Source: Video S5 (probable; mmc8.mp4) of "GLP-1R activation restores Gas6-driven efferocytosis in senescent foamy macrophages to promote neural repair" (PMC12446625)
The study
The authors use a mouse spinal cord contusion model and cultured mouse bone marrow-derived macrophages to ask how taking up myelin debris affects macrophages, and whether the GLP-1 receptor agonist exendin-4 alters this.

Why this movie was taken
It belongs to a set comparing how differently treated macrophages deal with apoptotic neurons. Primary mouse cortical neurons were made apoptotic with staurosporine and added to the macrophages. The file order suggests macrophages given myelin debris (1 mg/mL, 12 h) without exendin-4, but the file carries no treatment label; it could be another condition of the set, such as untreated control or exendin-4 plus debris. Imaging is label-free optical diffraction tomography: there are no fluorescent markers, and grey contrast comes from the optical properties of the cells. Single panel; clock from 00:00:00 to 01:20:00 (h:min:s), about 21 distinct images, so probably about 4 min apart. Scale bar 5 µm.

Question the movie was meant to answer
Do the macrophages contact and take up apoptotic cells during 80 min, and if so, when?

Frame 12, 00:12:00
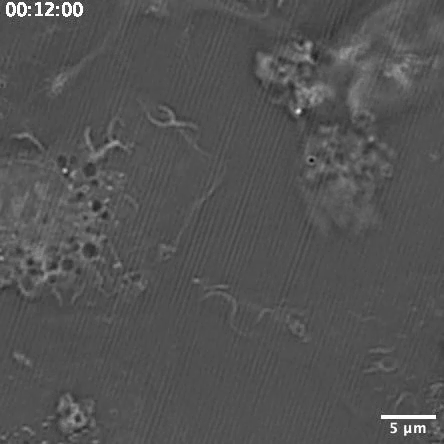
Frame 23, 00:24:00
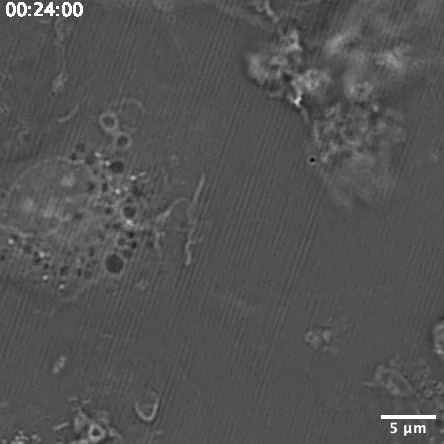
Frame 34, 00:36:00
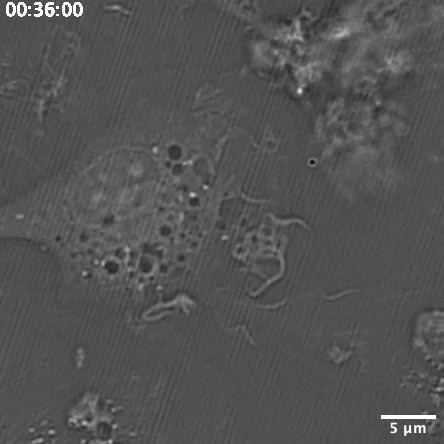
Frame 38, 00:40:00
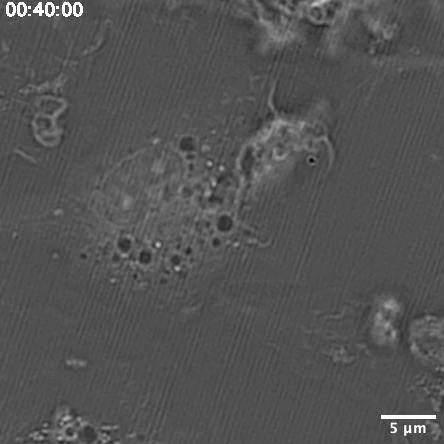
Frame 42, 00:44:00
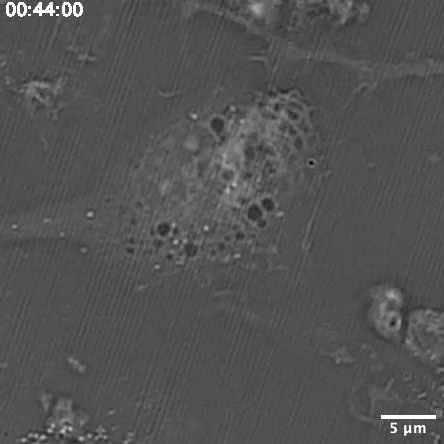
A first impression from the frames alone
Still material moves in two steps as the macrophage nears, then leaves as one unit. Seen: the granular body keeps its texture until 20 min, shifts at 24 min while the macrophage's outer ridges work on that side, then leaves with the clump and most of the hazy mass between 36 and 40 min, the same interval in which the macrophage raises its large protrusion. A fixed particle nearby stays put, so field drift does not explain it. At 24 min the dense granule on the clump briefly stretches into a strand toward the granular body, suggesting a physical tether. Inference: a neighbouring cell may hold this material and withdraw on contact with a faint lamella, carrying possible prey away from an approaching phagocyte. The order of cause is unresolved: departure may have freed space for the protrusion. This is one event, so the timing may be chance.

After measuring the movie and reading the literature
Material nearing a macrophage vanishes: eaten or withdrawn?
In one filmed event, granular material near an approaching macrophage shifts about 2 µm while the macrophage's visible front is still roughly 8 µm away, then disappears between 36 and 40 minutes; the paper outlines this as uptake of a dead cell, and the movie proves neither uptake nor removal by a neighbouring cell.

The decisive tests are missing. No dye marks the corpse, no label separates the cells, and nothing was imaged between 36 and 40 min. This is one event in one movie.

A macrophage crosses the field toward a pale pile: a bright clump, a hazy mass and, nearest the macrophage, a granular body. The first reader saw the body stay still, move in two steps, and leave as a unit, perhaps carried off by a neighbouring cell.

The movement is real. The body is nearly still to 20 min, then jumps about 2.3 µm up and right at 24 min. The description needs correcting: it also swings about 2 µm right at 32 min and back at 36 min, and body, clump and haze take different vectors. This argues against stage drift better than the fixed dot, which could be dirt in the optics.

Timing weakens the proposed cause. With contrast stretched, the macrophage's faint front lies about 8 µm short of the body at 24 min and 3.6 µm short at 36 min, in this slice. The first shift came before visible contact. The final departure cannot be ordered against contact.

Where did the body go? It was recovered in 0 of 4 later images, with matches near mirrored controls. A bright ridged protrusion of similar size appears beside the old site and the cell's integrated brightness rises by a third at 40 min. That fits uptake. Against it, a protrusion also formed away from the body at 36 min, mean brightness barely exceeds its value at 16-24 min, the rise had faded by 64 min, and total brightness did not rise in mmc5, where uptake is visible. For withdrawal, clump and haze leave in the same interval, a ridged mass sits at the top edge and thin fibres remain. A rigid move with the clump is not seen, but that test is weak.

Fig. 3L shows these frames as the control row, so this is Video S4. The authors outline the body at 0 and 20 min and the protrusion at 40 min as the same apoptotic cell. Figs S3 and S6 remained unopened.

My judgement for this event: uptake about 0.45, withdrawal about 0.3, the rest detachment, focus change or other. Corpse capture by lamellipods and contact-triggered retraction are both known. In 0 of 5 other movies is withdrawal clearly seen. What remains is a caution: the outline links two objects whose identity this movie does not establish.

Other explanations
1. Neighbour withdraws and carries the body off (first reader), about 0.3.
FOR: clump and haze leave their sites in the same interval; a ridged, vesicle-bearing mass sits at the top edge at 40-52 min; thin fibres remain near the old site at 44 min.
AGAINST: parts move by different vectors; the body was not found higher up; the 24 min shift began with the visible lamella about 8 µm away (the reader's own refuting condition, for the first step only); a 3.6 µm gap remained at 36 min in this slice. A rigid move with the clump would put the body near x 335, y 112 at 40 min, where no such body is seen. That test is weak: the clump match is poor (0.62 against a null of 0.49), the predicted area overlaps the protrusion, and a nearby box is not at background (SD 4.3 against 1.9; only the area further right is, 2.0).
The timing of the final departure against contact is unresolved.

2. Detachment, collapse or focal change of the pile, about 0.15.
FOR: the clump blurs at 28 min; one slice is shown.
AGAINST: the body does not return and the field stays in focus.

3. Remote pulling by the macrophage before contact, under 0.05: the 24 min motion is away from it.

4. Stage drift or splice, under 0.03: parts move differently in the same interval, and the image change at 40 min (7.87) is close to that at 32 min (7.55).

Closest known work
PMC12446625 (source, opened by passages and figures): same event, read as uptake by a control macrophage; no pre-contact motion or neighbour discussed in what I read. It is the nearest.

PMC7262594 (opened, passages): fly macrophages envelop corpses by lamellipods or draw material in by filopods. Same kind as the favoured reading; labelled and imaged every 15 s; no withdrawing neighbour in the passages read.

PMC4398973 (opened, passages): fly haemocytes retract their lamellae after lamella contact. Nearest precedent for withdrawal; separation follows contact, while here the first shift precedes visible contact, and no prey is carried in the passages read.

PMC9674339 and PMC12716991: search abstracts only; neither describes carrying prey away.

Left as new: only an unlabelled single-event detail (pre-contact shift and back-and-forth), which is ordinary motion in a cell pile until shown otherwise.

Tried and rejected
- Rotation-tolerant template search for the body after 36 min: 0 of 4 images. It found two cases known to be present (body at 32 min, macrophage interior at 40 min), but cannot find material that deforms.
- The clump's bright part matched at 0.80, its mirror image at 0.76: discarded.
- Macrophage brightness as proof of uptake: not specific. The positive control mmc5 was mixed, earlier frames of this movie have similar mean brightness, and the rise had faded by 64 min.
- Automatic tracking of the dark dot failed; judged by eye.
- Lamella-profile row bands contaminated by the dot or the clump were not used.
- Searches for phagocytes competing for prey gave no direct match.
- Not run, no calls left: blind scoring of approach events in all movies; mmc6, 11, 12, 14; Figs S3 and S6.

